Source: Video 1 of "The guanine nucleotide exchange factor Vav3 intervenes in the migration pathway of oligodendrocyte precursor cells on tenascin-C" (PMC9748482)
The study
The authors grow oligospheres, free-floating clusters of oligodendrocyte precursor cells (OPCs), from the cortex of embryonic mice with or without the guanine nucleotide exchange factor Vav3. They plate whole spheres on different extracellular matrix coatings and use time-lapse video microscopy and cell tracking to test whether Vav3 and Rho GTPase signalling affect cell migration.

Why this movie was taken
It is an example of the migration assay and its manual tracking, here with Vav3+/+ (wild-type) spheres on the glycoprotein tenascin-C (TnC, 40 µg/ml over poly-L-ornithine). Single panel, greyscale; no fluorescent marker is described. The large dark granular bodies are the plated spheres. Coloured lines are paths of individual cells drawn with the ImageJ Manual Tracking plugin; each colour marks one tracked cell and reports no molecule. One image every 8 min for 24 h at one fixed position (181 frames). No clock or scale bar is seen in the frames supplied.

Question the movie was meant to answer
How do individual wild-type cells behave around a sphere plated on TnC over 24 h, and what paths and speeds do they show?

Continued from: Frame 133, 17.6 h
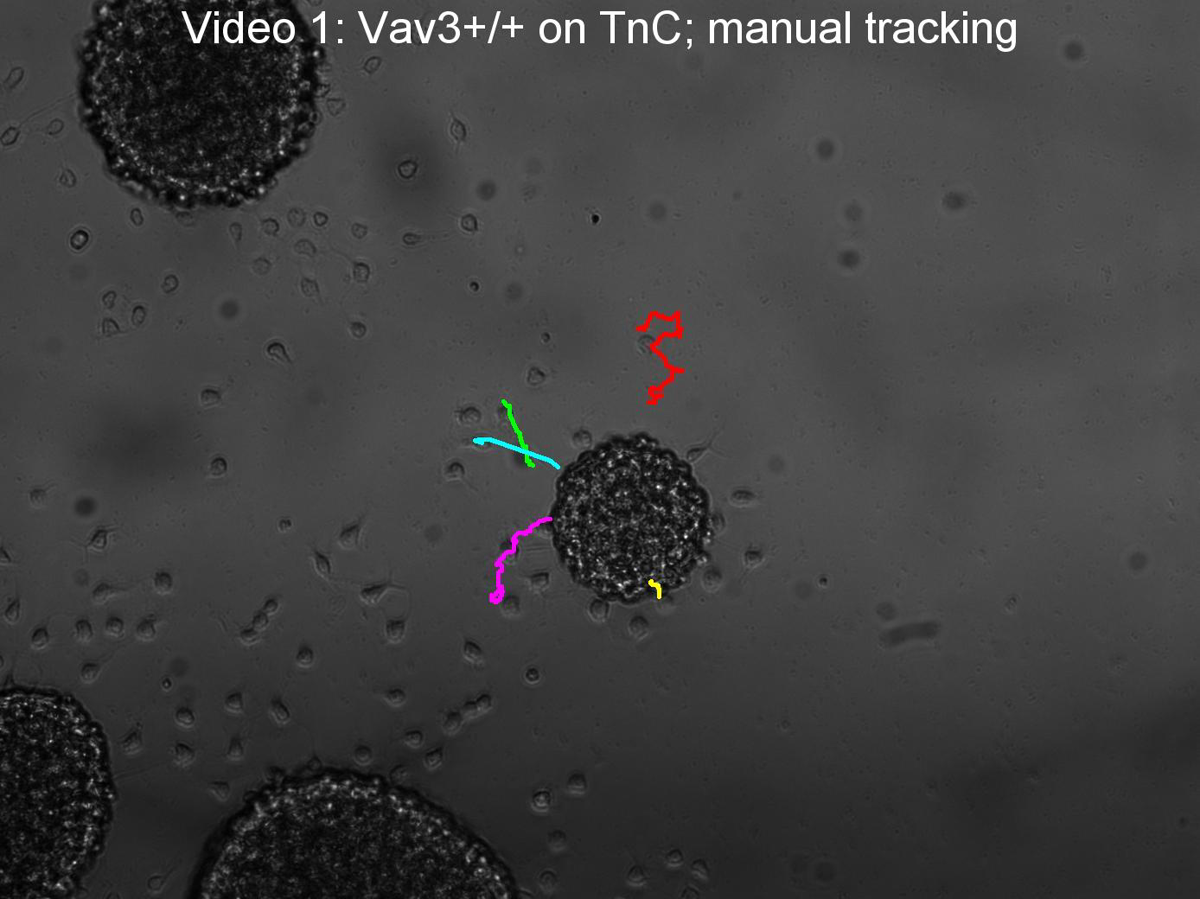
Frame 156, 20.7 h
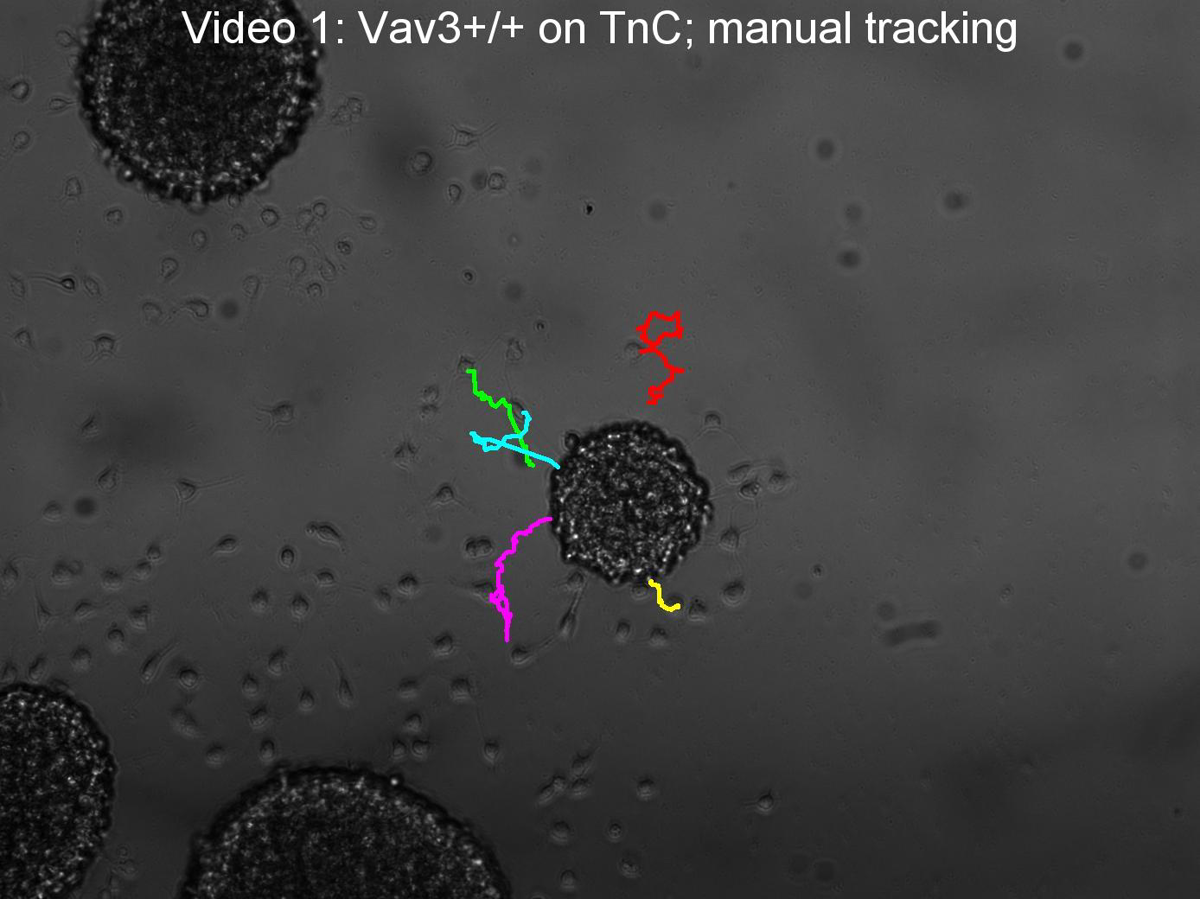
The OPCs keep dispersing, but those tracked mostly re-orient rather than run straight. The third tracked OPC continues outward in zigzag steps, so its earlier straight run was a temporary phase of persistence. The cell that shot along its process stalls until about 19 h, then turns back toward its sphere and sideways by 20.7 h. The second advances until about 19 h, pauses and doubles back, while the first recrosses its old path. The lower-rim OPC finally moves outward, then turns along the rim. Such reversals argue against a strong outward cue or steady repulsion from the sphere acting alone; competing Rac-driven protrusions, weakly stabilised on tenascin-C, are a plausible cause.

Nearby, an OPC keeps a thin thread to the sphere from about 19.3 h. It becomes spindle-shaped and moves back along this thread by 20.5–20.7 h. A retained tail can thus keep an escaped cell tethered and may help turn it round.

The population is also renewing itself. One OPC near the largest intact sphere divides at about 17.7 h and another, just off the small sphere, at about 19.7 h; the daughters separate and crawl. A different OPC rounds up near 18.4 h, then shrinks into a small dark body without splitting, and is probably dying.

The small sphere holds its place until about 20 h, then starts to shift away from the fused spheres.

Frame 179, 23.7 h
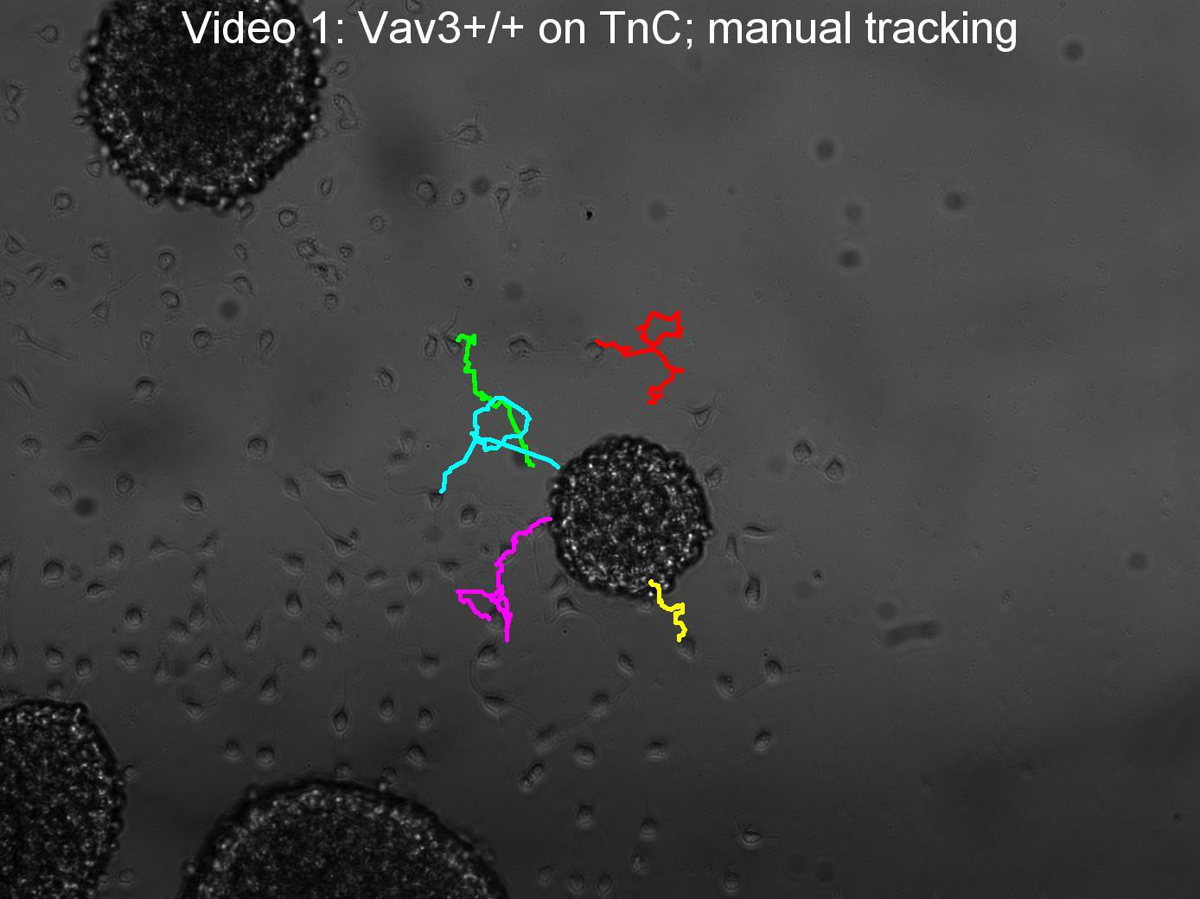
By the end of the day the tracked OPCs crawl well but convert little of that travel into distance. The cell that shot along its process closes a nearly full circle by about 22.1 h, then heads away from its sphere. The second runs sideways, then turns back and by 22.7 h is creeping toward its old path. The third, the most persistent, moves outward until about 22 h, then pauses and hooks. The lower-rim cell resumes outward steps, while the first creeps steadily sideways. All five end within about one small-sphere diameter of where tracking began. Fronts that form readily but last briefly, perhaps because adhesions on tenascin-C mature poorly, would explain this; Vav3's share needs the knockout.

Migration and proliferation alternate within a cell. Between the spheres, an OPC loses its processes and rounds up from about 21.6 h, divides at about 22.5 h, and its daughters move apart and extend processes again by about 23.3 h.

Several untracked OPCs now show long, thin, curving processes, probably trailing tails or exploratory extensions; without markers, these do not indicate differentiation. The halos largely intermix between spheres.

The small sphere shifts away from the fused spheres until about 21.6 h, then back by about a cell length, while particles on the coating stay in place: it remains loosely anchored.

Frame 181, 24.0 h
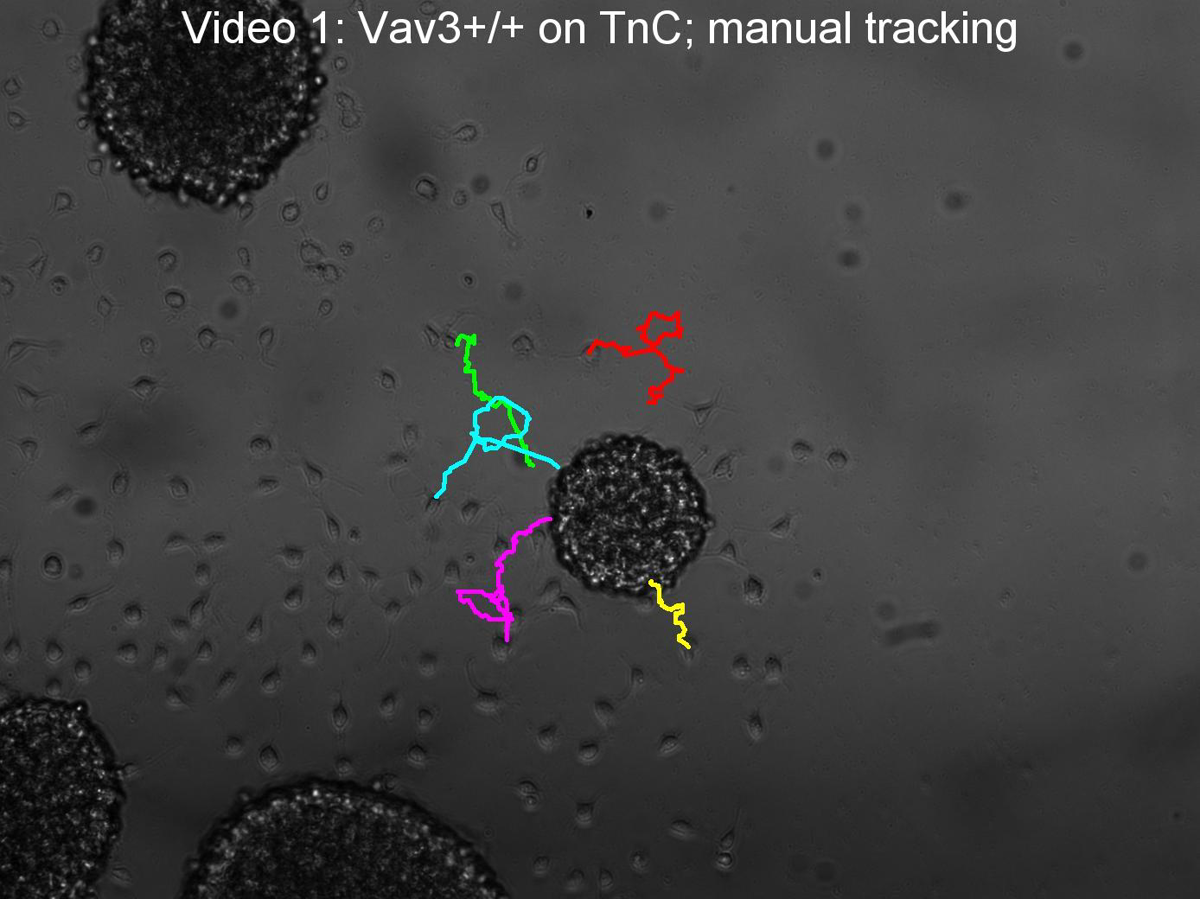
The OPCs are still motile when recording ends, so 24 h is a cut-off and not an end point for dispersal. In the last 16 minutes the first tracked cell curves slightly, the lower-rim cell takes a short step outward, and the cell that had shot along its process edges farther from its sphere, while the third hardly moves. The second OPC's body slides sideways by about a cell length across its old path, so its stall was a pause.

The fixed particles hold still, so these small moves are not stage drift. All five cells still finish within about one small-sphere diameter of their starting points. Wild-type OPCs here thus combine frequent pauses with brief directed runs and turns, probably as short-lived protrusions compete on tenascin-C. The spheres remain compact, so dispersal has shed only part of each cluster. Vav3's contribution cannot be judged without the knockout.

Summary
Oligospheres balance cell–cell cohesion against substrate adhesion: an OPC leaves when its grip and actin-driven crawling outcompete its hold on neighbours. At first cohesion dominates. Every sphere is compact at 0 h, and the two bilobed bodies merge and round up over the first few hours. The first cells leave the large fused sphere from about 2 h, and from about 3.5 h tapered single cells gather outside both fused spheres. The largest intact sphere has a handful out by 8–9 h and releases many from about 10 h. The small sphere lets go of a few cells by 8 h, sheds mainly from one flank from about 13 h, then from most of its rim by 17.6 h. By 24 h the halos intermix, yet the spheres remain compact and have kept most of their bulk, so OPCs escape singly rather than spreading as a sheet. Rim cells send out thin processes before leaving, and one cell body shoots along such a process. Dispersed OPCs also round up, divide and crawl on: at least six divisions occur between 10.9 and 22.5 h, so escape is not the only source of cells in the halos. Tracked cells pause, run briefly and turn, probably because leading protrusions are short-lived. Rho GTPases, adhesions and Vav3 activity were not imaged, so their roles here come from other work.

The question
Partly answered. Wild-type OPCs on TnC leave singly and follow winding, stop-and-go paths with zigzags, reversals and one nearly closed loop. All five tracked cells finish roughly half to one small-sphere diameter from where tracking began, a net distance of at most about 15–45% of the path drawn. Directed runs occur but are temporary, such as the third cell's at 15.9–17.2 h. The fastest move, about three body lengths in under half an hour near 17 h, is real. This saltatory pattern matches OPCs on poly-L-lysine, reported to average about 10 µm/h with peaks above 100 µm/h [PMC3648797]; absolute speeds here are not available, because no scale bar is present. All five tracks belong to the last-shedding sphere and start at different times. In the companion Vav3−/− movie on TnC, the five tracks cover more path per hour on average and end somewhat farther from their starts, if the magnification is the same. One movie per genotype with hand-picked cells cannot establish a Vav3 effect.

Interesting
First, release is staggered, from about 2 h at the large fused sphere to 13 h for bulk shedding at the small one, mainly on the flank facing the others. Neighbouring cells or diffusible signals might promote exit; uneven coating or attachment is an alternative, and the small sphere's earliest escapees also left from other sides. The timing is clear, the cause uncertain. Plating isolated and paired spheres, or adding conditioned medium, would test it.

Second, spheres slide by one or more cell lengths while fixed particles show no lasting drift. The small one creeps toward its future shedding flank until about 12 h, slides away as cells leave, and later moves back and forth. Release of pulling cells, hidden basal traction or weak anchorage could explain it. A sphere also slides in the knockout movie, so Vav3 is not required for such movement. Motion is certain, mechanism not; traction force microscopy with basal imaging would help.

Third, the process may set the route before the body moves. One cell travels along a process laid down an hour earlier, while another keeps a thread to its sphere and moves back along it. The first case is well resolved, the tether's role in turning is a guess. Laser-cutting such processes, with myosin or Rac biosensors, would test whether they steer movement and whether tethers explain the reversals.

